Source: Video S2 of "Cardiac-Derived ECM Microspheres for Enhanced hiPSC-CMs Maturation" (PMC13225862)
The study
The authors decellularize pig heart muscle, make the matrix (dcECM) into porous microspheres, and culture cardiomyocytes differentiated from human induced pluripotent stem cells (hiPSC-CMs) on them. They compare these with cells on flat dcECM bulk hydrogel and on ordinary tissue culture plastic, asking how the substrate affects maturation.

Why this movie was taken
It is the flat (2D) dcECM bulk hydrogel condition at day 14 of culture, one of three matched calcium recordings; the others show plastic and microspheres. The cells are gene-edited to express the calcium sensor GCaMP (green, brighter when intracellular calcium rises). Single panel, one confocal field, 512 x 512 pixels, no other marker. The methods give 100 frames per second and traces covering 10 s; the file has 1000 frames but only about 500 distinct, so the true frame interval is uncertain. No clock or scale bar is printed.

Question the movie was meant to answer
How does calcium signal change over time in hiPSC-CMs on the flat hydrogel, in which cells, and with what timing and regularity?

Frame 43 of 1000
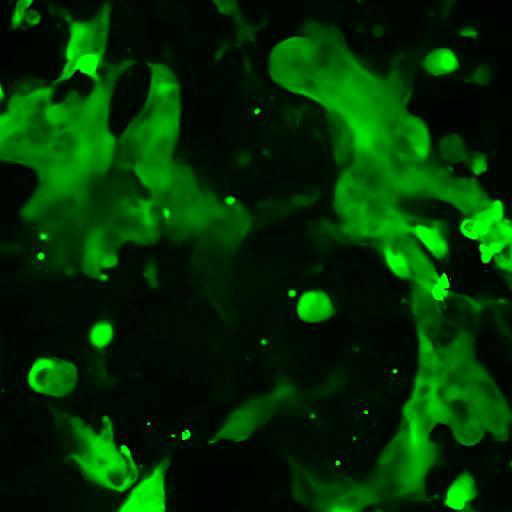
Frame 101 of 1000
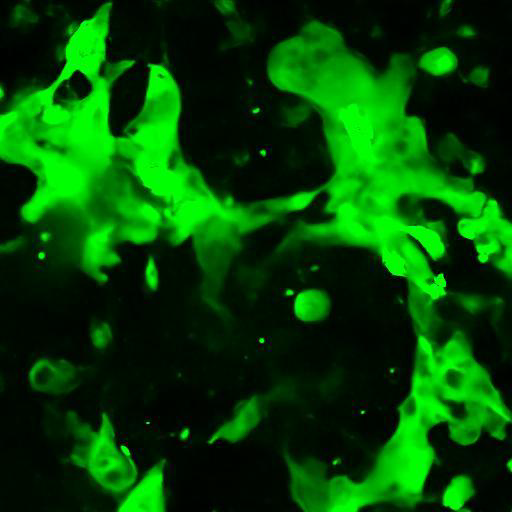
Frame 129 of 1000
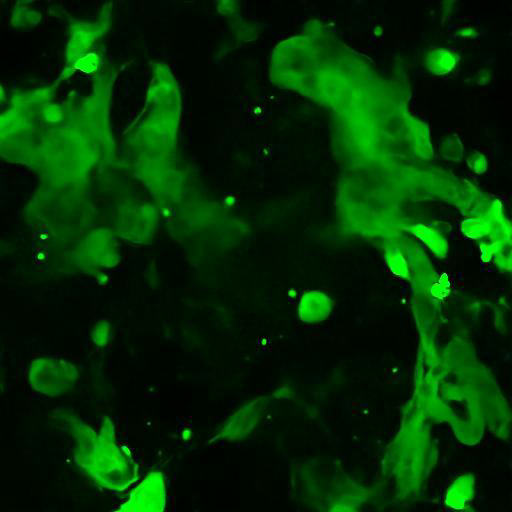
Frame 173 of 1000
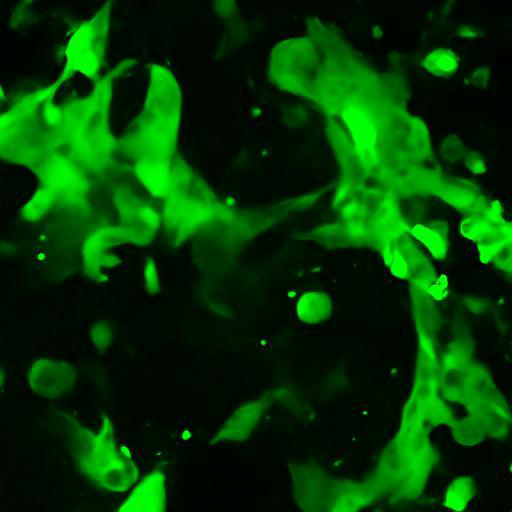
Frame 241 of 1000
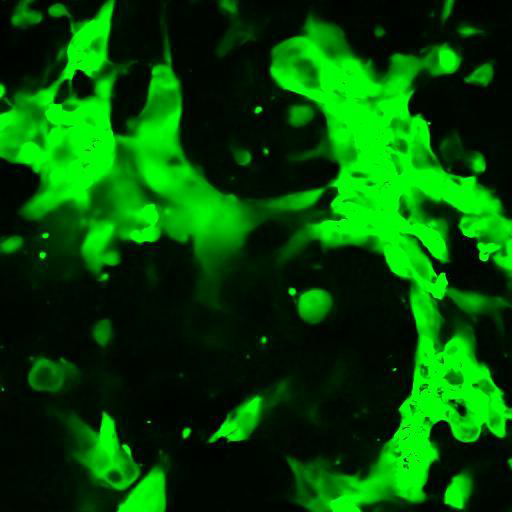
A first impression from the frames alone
Beat intervals take two values about 12 frames apart, with the same leading region in both. The noted onsets give intervals of 71, 68, 84, 73, 84, 71, 85, 82, 71, 85, 72 and 82 frames: six short, six long, none between 73 and 82, mostly alternating. A single noisy pacemaker should fill the middle. The right lower core leads after short intervals (onsets 155, 705, 862) and after long ones (239, 790), which weakens the idea of two competing sites inside the field. Inferred options are exit block or alternans in one pacemaker, an off-field site entering by the same path, or a roughly 12-frame cycle gating a pacemaker of about 6.5 such cycles. Twelve intervals are few, so the clustering could still be chance.

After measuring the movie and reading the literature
Heart-cell sheet shows two beat intervals
In one recording of stem-cell-derived heart muscle cells, the connected sheet waited about 4.7 seconds before six beats and about 5.6 seconds before six others, with nothing in between, but twelve intervals are too few to show that this is more than ordinary irregular beating.

The limits come first: one movie, one network, twelve intervals, no second hydrogel field and no voltage signal. The cause is untested.

What is seen is clear. Six of twelve intervals are 71.0 +/- 1.6 file frames, six are 83.6 +/- 1.2, and none lies between 73.4 and 82.2. The split holds in four network regions at three thresholds each. Post-hoc tests reject one broad distribution at p=0.01 or below. Regular alternation is not established (9 of 11 switches, p=0.07).

The gap is biological time, not a file fault. Cells that beat on their own complete 0.33 to 0.41 more cycles during long intervals, as real time predicts (0.35-0.36) and a splice would not (0).

The paper plots this recording without comment that I found: the Figure 4C hydrogel trace has the same intervals (r=0.992), giving about 4.7 and 5.6 s. Figures 5 and 6 concern later ages and other conditions, and the supplement has no interval analysis.

The same region, the right lower core, leads or ties in 12 of 13 beats, and activation maps do not differ between short and long intervals (0.761 within, 0.758 between). This supports the reader's doubt about two competing sites in the field. A 12-frame clock is neither supported nor fully excluded: the best grid is 14.1 frames, two-valued intervals with accumulating error fit as well, and no such rhythm is visible between beats. None of eight independently beating regions locks to the network or predicts its next interval, though a simulated gated rhythm is detected. A small cell in the leading core fires about 27 extra transients that the network does not follow; they precede beats no more than chance (3 of 12 within 10 frames, 2.7 expected).

The plastic culture is equally irregular but not two-valued. Of four microsphere regions, one favours two components, probably because of coarse sampling. So the pattern repeats in 0 of 2 movies, with that reservation.

Irregular spontaneous beating in such networks, dependent on substrate, is known (PMC4452796). What is left is the two-group spacing with a stable leading region, in a single short recording. I judge ordinary variability of one slow pacemaker most likely (about 55%), with a real two-valued mechanism possible (about 40%). Several minutes of recording with a return map would decide.

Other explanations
1. Splice or dropped block: contradicted by two independent cellular clocks and 0 repeated sampled frames. About 1%.
The next rivals share the 40% for a real mechanism:
2. Two competing sites in the field: not supported, maps do not separate by class, but sampling of 2 file frames and raster scan could hide small differences. About 7%.
3. The small fast cell at (row 222, col 402) in the leading core as gate: it is active at 13 of 13 beats (within 1.5 frames in 12; at beat 790 its event starts 5 frames earlier) and fires about 27 extra transients. Extras do not precede beats more than chance: within 10, 15, 20 frames in 3, 4, 7 of 12 against 2.7, 4.5, 6.0 expected (p 0.40-0.72). Neither the last extra's lead (p=0.63) nor extras per interval (short 1,2,1,2,2,3; long 3,2,3,3,2,2; p=0.14) sorts the classes. About 3%.
4. Gating by the separate oscillators: 0 of 8 regions lock at p<0.05 (R 0.04-0.44, lowest p=0.08) and 0 of 8 predict the next interval (p 0.28-0.95); a simulated gated rhythm gives R=0.97. Harmonics tested in 5 regions reach p=0.08 at lowest. About 2%.
5. A 12-frame clock: best grid is 14.1 frames; two-valued intervals with accumulating error fit as well in 23% of simulations; no diastolic peak near 12 frames. Against my rejection: a single broad renewal process fits the grid much worse (0 of 3000), and the step's error allows 6 versus 7 cycles of about 11.9. A clock invisible to calcium is untested. About 4%.
6. Exit block, concealed resetting, period-2 dynamics or an off-field pacemaker: untested, together about 24%.

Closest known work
Nearest: PMC4452796 (opened in passages), neonatal rat monolayers whose beat-period variability and number of initiation sites depend on the culture substrate. Same: irregular spontaneous beating of a 2D network on a chosen substrate. Differs: human cells; instability there goes with changing sites, whereas here one region leads 12 of 13 beats. Left as new: only the two-group spacing with a stable leading region, in one recording.
PMC6773847 (opened in passages): beat-rate variability in human ESC/iPSC bodies; most return plots are one ellipse, CV about 0.02 in hESC. Differs: two groups, CV 0.087.
PMC12900431 (opened in passages): phase resetting of hiPSC-CM spheroids and modulated parasystole, which yields alternating intervals. A possible mechanism class; no second source identified here.
PMC4062511 (opened in passages): guinea pig sinoatrial cells with Gaussian cycle lengths and no autocorrelation at lags 1-20.
PMC8920264 (opened in passages): pacemaker translocations in stem-cell cardiomyocyte sheets; no class-related translocation here.
PMC8178324 (opened in passages): clusters beat slower than most isolated cells, like the slow network beside faster separate cells here.
PMC11666346 (search result only): strength alternans in hiPSC-CMs.

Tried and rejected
Splice check by independent clocks (rejected). An earlier version pooled frames per cycle (36.0 short, 35.0 long), which included one extrapolated interval; the corrected comparison uses only intervals inside the clock's record (34.6 and 35.1). Activation maps by class (no difference). Phase locking and phase-dependent prediction (0 of 8 regions; positive control passed). Grid test for a fixed clock (not decisive). Diastolic search at 12 frames (none). The (222,402) cell as driver (no better than chance). The mean change in the network at its extra events was -9.8 +/- 3.8 grey levels, negative because of the decaying transient, so a small depolarising effect cannot be excluded. Amplitude or duration alternans (slight recovery only; r FWHM to next interval -0.46, untested for significance). Threshold crossings in noisy oscillators (M150, L2, UL2, L90) gave spurious events and make their negatives weaker. Limits: 2-frame sampling, 10% saturated pixels at peak, raster scan.

